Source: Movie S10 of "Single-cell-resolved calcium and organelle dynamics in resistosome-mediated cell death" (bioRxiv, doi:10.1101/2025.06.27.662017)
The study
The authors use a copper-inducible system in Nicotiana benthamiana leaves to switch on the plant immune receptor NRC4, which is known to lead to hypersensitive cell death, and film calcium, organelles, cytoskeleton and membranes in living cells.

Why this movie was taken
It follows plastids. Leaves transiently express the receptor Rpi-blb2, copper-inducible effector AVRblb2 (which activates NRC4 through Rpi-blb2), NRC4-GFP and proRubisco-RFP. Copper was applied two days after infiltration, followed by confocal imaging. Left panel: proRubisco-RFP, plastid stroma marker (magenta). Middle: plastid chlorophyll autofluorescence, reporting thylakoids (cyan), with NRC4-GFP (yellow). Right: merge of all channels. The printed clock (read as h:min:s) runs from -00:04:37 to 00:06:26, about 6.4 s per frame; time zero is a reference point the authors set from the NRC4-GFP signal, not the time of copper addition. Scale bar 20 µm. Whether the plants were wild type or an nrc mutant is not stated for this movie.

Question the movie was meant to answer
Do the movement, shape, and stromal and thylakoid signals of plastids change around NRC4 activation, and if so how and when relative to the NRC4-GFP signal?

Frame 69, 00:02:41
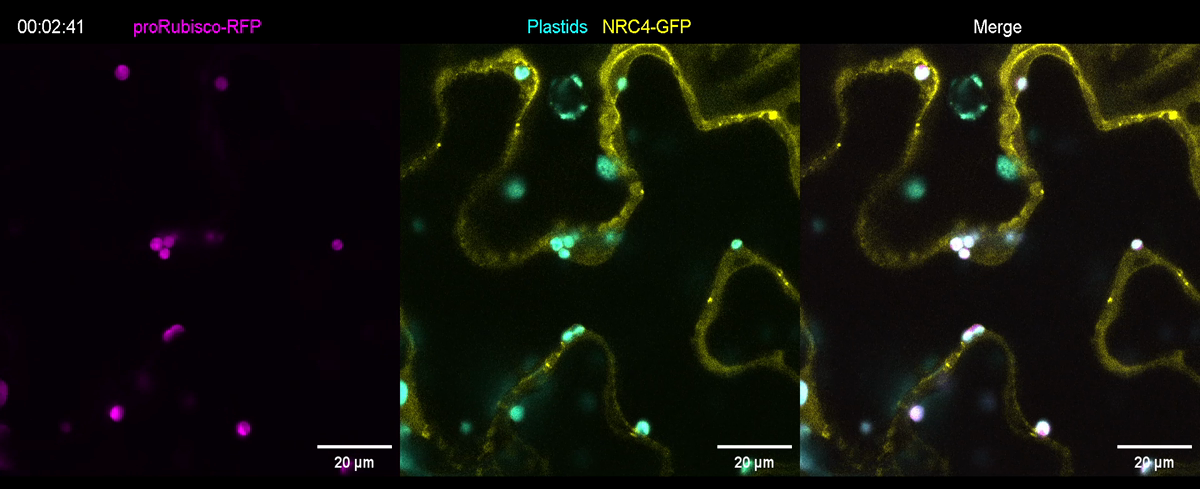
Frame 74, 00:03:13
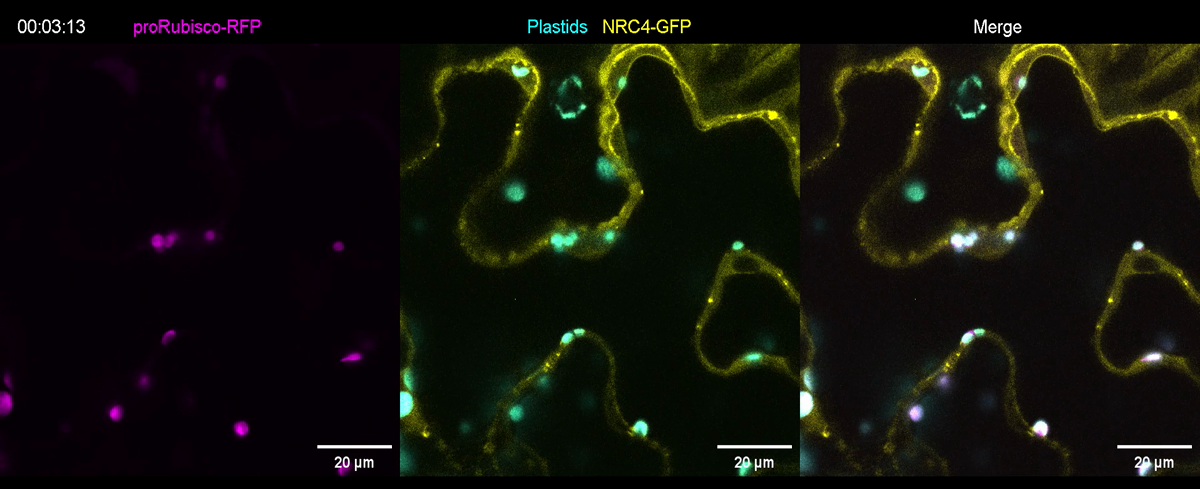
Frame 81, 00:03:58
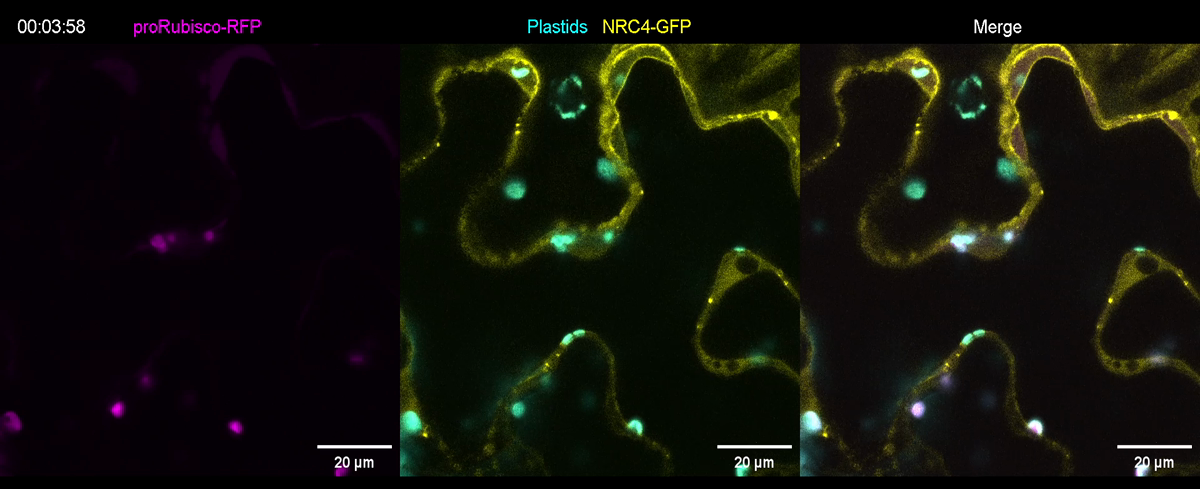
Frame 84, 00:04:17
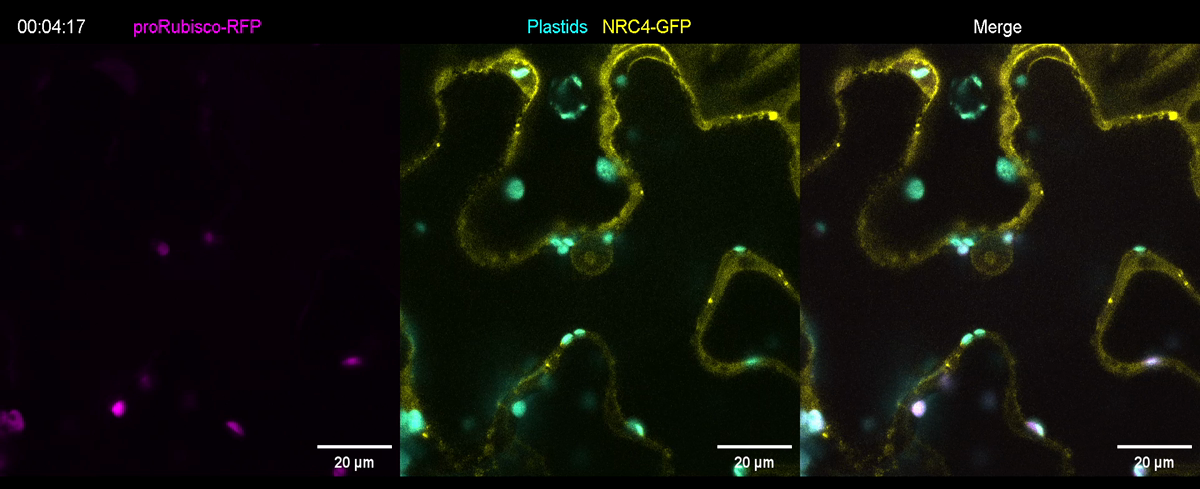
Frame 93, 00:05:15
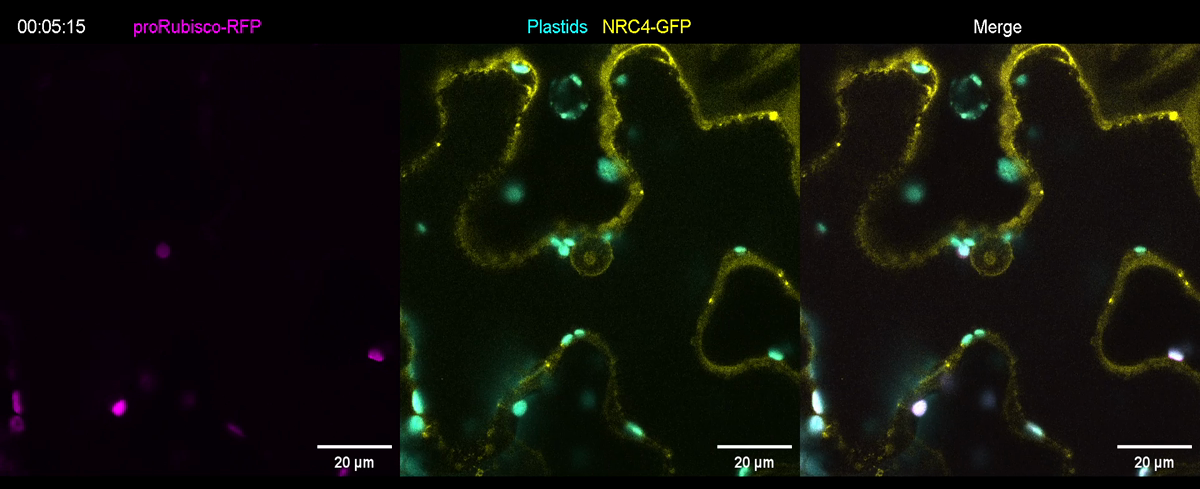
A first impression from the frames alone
Plastids empty one by one in abrupt steps, keeping their thylakoids. Seen: individual plastids lose compact proRubisco-RFP, often within one 6 s interval, while chlorophyll stays in place. The upper-lobe plastid and one crest plastid empty in the same interval (frames 70-71) about 80 µm apart, but others hold out for up to three more minutes. RFP haze appears in nearby cytoplasm. Known: leaving the focal plane would dim both signals, and bleaching would not empty one plastid at a time. Inference: all-or-none envelope failure with a threshold specific to each plastid under a stress shared across the cell. Soluble stroma leaving while thylakoids remain is an unusual, sharply resolved event in NLR-triggered death.

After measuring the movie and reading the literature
Plastids burst one after another before vacuole breaks
In one plant cell killed by its own immune receptor, plastids lose their soluble contents at different moments over about three minutes; in the three clearest of about ten plastids the chlorophyll membranes stay behind. The paper already reports the bursting, but not the one-by-one timing.

Limits first. This is one cell in one single-plane, display-scaled movie. No other movie opened has a stroma marker, and envelope markers, z-stacks, osmotic support and an inactive-receptor control are absent. Cause and mechanism are untested.

Activation of the immune receptor NRC4 kills leaf epidermal cells within minutes. Here a soluble red stroma protein and chlorophyll report on plastids.

The event is real. The upper-left plastid drops from 0.74 to 0.13 of its frame-59 red signal between frames 70 and 71, while chlorophyll falls 16%. In the same six seconds the cytoplasm beside it fills with red and the chlorophyll flattens into a crescent. About half of the lost signal is recovered in plane. Release of stroma is by far the best reading; which membrane fails is not seen.

About ten plastids in this cell lose their red signal. Three do so sharply with chlorophyll largely kept: upper left (71), left crest (75-76) and the last cluster member (100). A same-interval cytoplasmic gain is clear in two, upper left and upper right. The rest are mixed: chlorophyll also falls in upper right, right crest, tip and near-nucleus plastids, one upper-right plastid may simply move away, and most of the cluster fades gradually. Two distant pairs empty together, but chance gives that often.

At frames 82-83 both fluorescent proteins flood the central vacuole and red rims by crest and tip vanish. From this I infer one shared cell and that most plastids emptied before the tonoplast failed. One plastid held its stroma 1.8 min longer.

From frames 60-62 the red-to-chlorophyll ratio slides in four of five groups. Against a cell-wide phase: the crest pair does not join until frame 66, upper right rebounds, and another lower plastid declines slowly too. The comparison plastid is flat to about frame 88 but falls later. The red area of the upper-left plastid does not grow before its burst. This is only a lead.

The paper reports swelling, burst, release and intact thylakoids, and Fig. 4F-G show this very plastid. Fig. 4H has two steps of cytosolic red matching frames 67 and 75. I found no statement of staggered timing or dimming. Kwon 2013 saw stromal GFP leave individual tobacco chloroplasts within 30 s frames, read as release from intact chloroplasts.

Verdict: the core is in the paper. Staggered timing is seen in one cell; a plastid-specific threshold is not demonstrated, and gradual losses speak against strict all-or-none failure.

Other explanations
1. Focus or movement: rejected for upper-left and left crest (chlorophyll kept, outline still visible); not excluded for upper-right second plastid and contributes to tip, right crest and upper-right. About 5% for the 3 clean cases, about 20% for the others.
2. Bleaching: does not give a one-interval drop with local cytosolic gain; low1 RFP/chlorophyll flat to about f88. Under 2% for the step.
3. pH quenching in a sealed plastid: contradicted for upper-left by the cytosolic gain; not tested for plastids without a measured gain; possible for slow dimming.
4. Protein export from intact plastids (as read by Kwon 2013): their frames also show complete loss within 30 s, so speed alone does not exclude it; outline collapse favours rupture. About 8%, higher for gradual cluster members.
5. Codec timing: losses at f67, 71, 75, 79, 83 are 4 frames apart; frame-difference energy has no clear 4-frame period, and the paper's trace steps at similar times. Unlikely, not fully excluded without raw data.
6. Shared trigger crossing plastids together: two co-timed pairs are within chance; neither shown nor excluded.

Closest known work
Nearest: source preprint 10.1101/2025.06.27.662017 (opened, passages and figures): same movie, same plastid, same burst with thylakoids kept. Left as new: only per-plastid timing, its order against tonoplast failure, and a tentative pre-burst dimming.
PMC3682959 Kwon 2013 (opened, passages): stromal GFP leaves tobacco chloroplasts between 30 s frames under Erwinia infection, chlorophyll kept; read as release from intact chloroplasts, within about 1 h, not NLR-triggered.
PMC9196835 (opened, passages): individual chloroplasts degraded beside normal ones in the fc2 mutant; electron microscopy, no release kinetics.
PMC3466136 (opened, passages): lace plant death sequence including tonoplast rupture; no plastid bursting in passages read.
PMC9645581 (abstract only): plastid pathway in N. benthamiana hypersensitive death.

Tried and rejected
Automatic tracking merged crest and cluster plastids; fixed boxes and montages used instead. Co-timed pairs: within chance. Four-frame codec period: not found. Pre-burst leak: upper-left lost about a quarter of its RFP while lobe cytoplasm stayed 7.1-8.3, so leak is disfavoured, though the display black level could hide a faint rise and early pixels were saturated (11 at f58, 0 at f61). Other lobe: URwall2 cytoplasm does brighten before f71 (7 to 19 at f67), so a leak or an out-of-plane burst there is possible. S14 chlorophyll shape: plastids too small to judge. S17: tonoplast marker, no plastid panel. Elongated right-hand plastid vanishing at f64-65 loses chlorophyll equally (120 to 23): movement, not emptying.

